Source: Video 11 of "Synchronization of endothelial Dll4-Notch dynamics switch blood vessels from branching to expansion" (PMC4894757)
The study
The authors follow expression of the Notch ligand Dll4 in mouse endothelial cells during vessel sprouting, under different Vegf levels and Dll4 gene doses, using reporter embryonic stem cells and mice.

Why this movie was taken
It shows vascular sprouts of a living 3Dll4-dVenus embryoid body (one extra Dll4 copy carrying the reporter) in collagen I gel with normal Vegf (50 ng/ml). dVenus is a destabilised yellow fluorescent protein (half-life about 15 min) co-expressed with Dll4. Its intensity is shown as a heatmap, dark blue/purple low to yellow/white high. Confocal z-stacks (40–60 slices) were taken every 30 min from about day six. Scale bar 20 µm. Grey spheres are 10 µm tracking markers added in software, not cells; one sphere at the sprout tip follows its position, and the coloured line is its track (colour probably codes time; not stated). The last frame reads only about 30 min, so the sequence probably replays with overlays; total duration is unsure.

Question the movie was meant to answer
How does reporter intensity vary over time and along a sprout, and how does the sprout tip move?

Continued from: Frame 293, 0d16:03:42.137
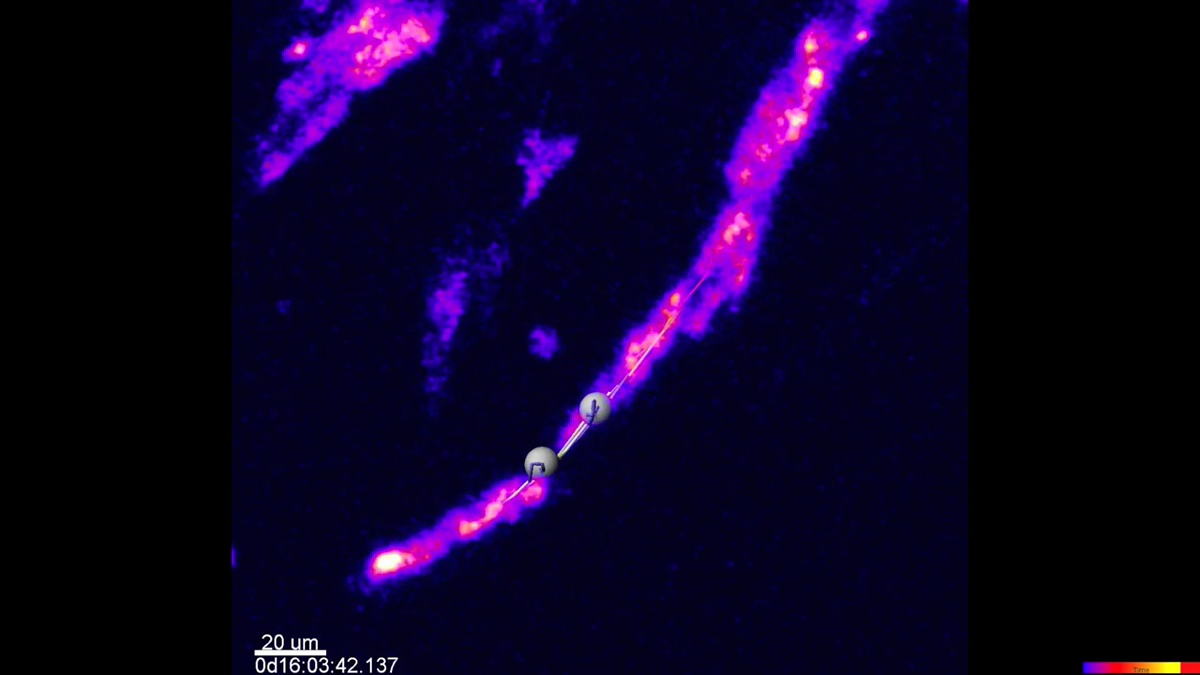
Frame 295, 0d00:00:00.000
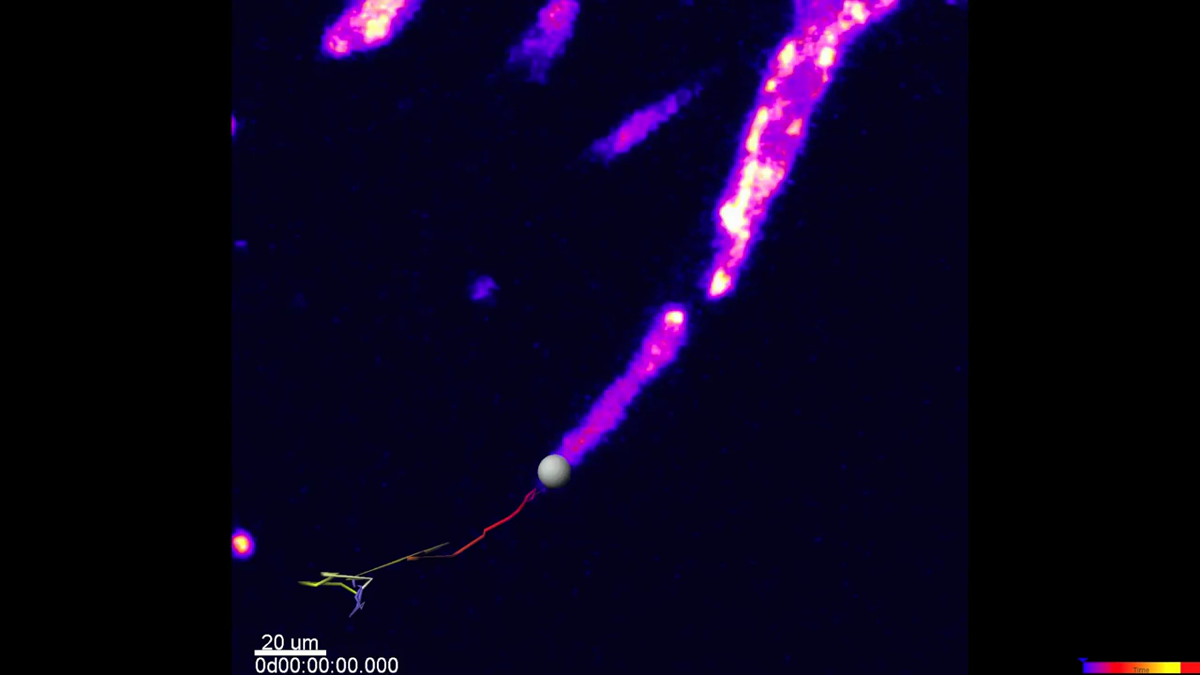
The clock has restarted, so these are the same starting endothelial cells, and the return of bright trunk dVenus is neither Dll4 re-induction nor sprout collapse. One marker now sits on the leading cell's dim front, and its track isolates the tip's own path.

The tip's motility changes character along that path. It first makes net progress with small back-steps and one clear reversal of roughly 14 µm, followed by a long forward stretch, matching the recoil before 10 h and the surge to 11 h. Beyond that it doubles back repeatedly within about 20 µm. The net 60 µm was therefore already gained by 11 h, after which protrusion and retraction nearly cancelled. I earlier credited the frontal spread of tracks to steering alone; recoil clearly contributes.

The leading front is dim now, before the directed run, and was bright during the late wavering. Higher Dll4 expression could accompany slowing, but compaction could produce the same pattern.

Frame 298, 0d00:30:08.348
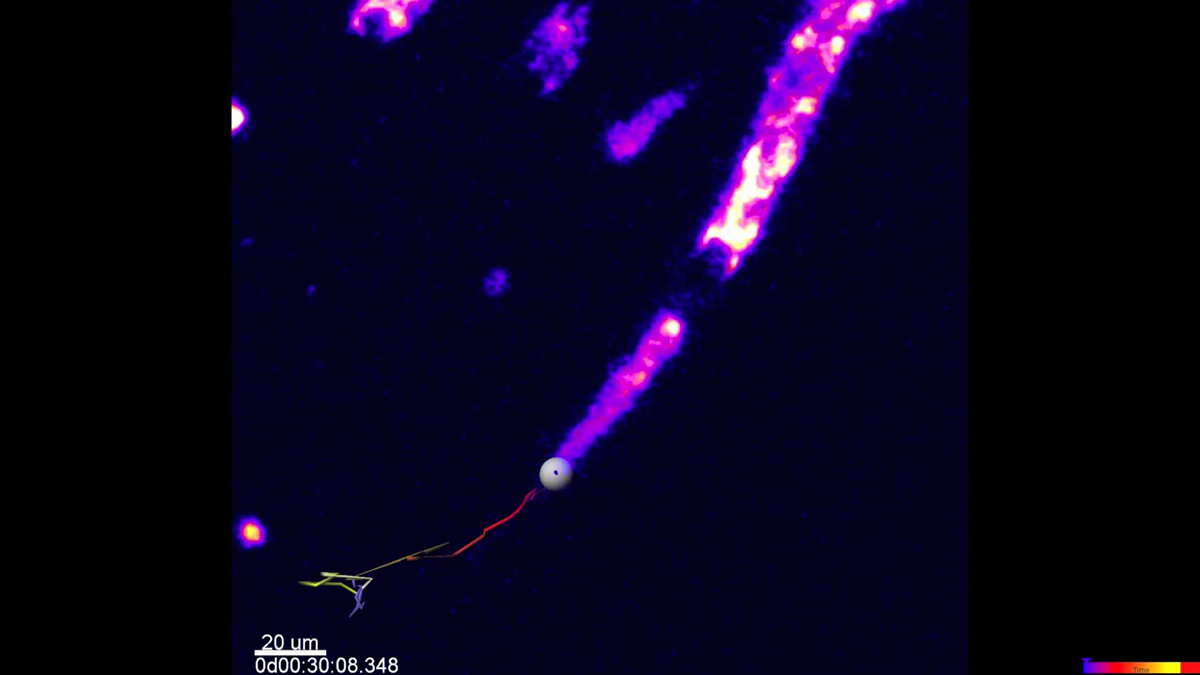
The leading cell starts by probing ahead of itself while the trunk front rearranges. A thin, very reporter-poor process reaches at least 25 µm beyond the leader's bright front, past the tip marker, so exploration comes before the body advances.

The tip marker itself barely moves in view, but separate objects shift back together by 4–5 µm, indicating gel movement or drift. Allowing for that, the leader's front gains about 4 µm and its dVenus-bright rear about 7 µm, fitting slow advance with rear retraction. The trunk front draws back 6–7 µm in view, of which only about 3 µm is its own, as it changes from a tapered end to a broad, notched one. Faint reporter spans the wider gap, strengthening the case for a thin cellular bridge, perhaps under tension.

dVenus rises across the front 30–40 µm of the trunk, much of it reaching the top of the display scale, but weakens farthest back, so a local rise precedes the trunk's early decline. Thirty minutes allows new Dll4 expression, but packing or sliding of cells could look the same.

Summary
Endothelial cells invaded collagen as a sprout of leading and following cells. Vegf generally raises Dll4, and Dll4–Notch signalling restrains neighbouring cells; dVenus reports recent Dll4 expression here, but not Notch activity. At 0 h the trunk was patchy and mostly brighter than the leader, and by 0.5 h its front had brightened further while the leader sent a thin process ahead. Over 5 h the leader advanced haltingly while trunk signal fell, then its front surged by 6.5 h. A bright follower left the trunk after about 4 h, crossed the gap and overlapped the leader. The pair compacted, recoiled about 17 µm by 10 h and surged by 11 h, with strong reporter patches. After another advance to 13 h, the front mostly retracted until 15.5 h and then paused at 16 h, while trunk cells kept moving. Thin, reporter-poor processes repeatedly preceded brighter bodies. Protrusion, changing matrix grip and rear contraction probably drove this stepwise migration. Later passes replayed the same 16 h with a row of markers, then two of them, then the tip marker alone, so their restarts were not biological events.

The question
The movie answers this partly. Tip motion is clear: about 60 µm net in 16 h, all of it gained by 11 h, through bursts, pauses and recoils (second and last passes; 0, 6.5, 10, 11, 13.5 and 15.5 h). The whole field drifts by about 5 µm in the first hours, so small early steps are uncertain, but not the later surges and recoils. Reporter is uneven along the sprout and changes within hours, sometimes within 30 min. The trunk declines early and later regains patches, while the leading pair changes from mostly dim to strongly patchy (0, 6.5, 8.5, 11 and 15.5 h). Regions are often out of step, with some shared decline early. Individual Dll4 oscillations are unproven: cell borders are unseen, the markers sample positions behind the tip and cross cells, the brightest patches reach the top of the display scale, and thickness or overlap alters brightness.

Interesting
1. Rapid extension does not require high Dll4 reporter. The dim neighbour extended over 20 µm between 10 and 11 h. Motility may be partly uncoupled from current Dll4 expression. Confidence is high for the observation, low for the cause. Test: mosaic membrane and nuclear labels with dVenus, plus acute Notch inhibition.

2. The pair's rear lost about a third of its signal between 13 and 13.5 h with little change in width, as trailing cells arrived, but its total signal was already falling by 12.5 h. Falling Dll4 expression is plausible; contact-driven Notch activation may have added to it but cannot have started it. Confidence is moderate for falling expression, low for contact as its cause. Test: a Notch reporter and a constitutive volume label, imaged every 5 min with and without inhibitor.

3. Followers closed gaps along a narrow corridor and slid past one another, suggesting reuse of a matrix path or a thin cellular bridge. In mouse aortic sprouts, endothelial cells also move forward and backward and replace one another at the tip [PMC6594931]; no such replacement is resolvable here. Confidence is moderate for serial migration, low for guidance. Test: membrane, junction and collagen imaging, with laser cutting of the bridge or matrix path.

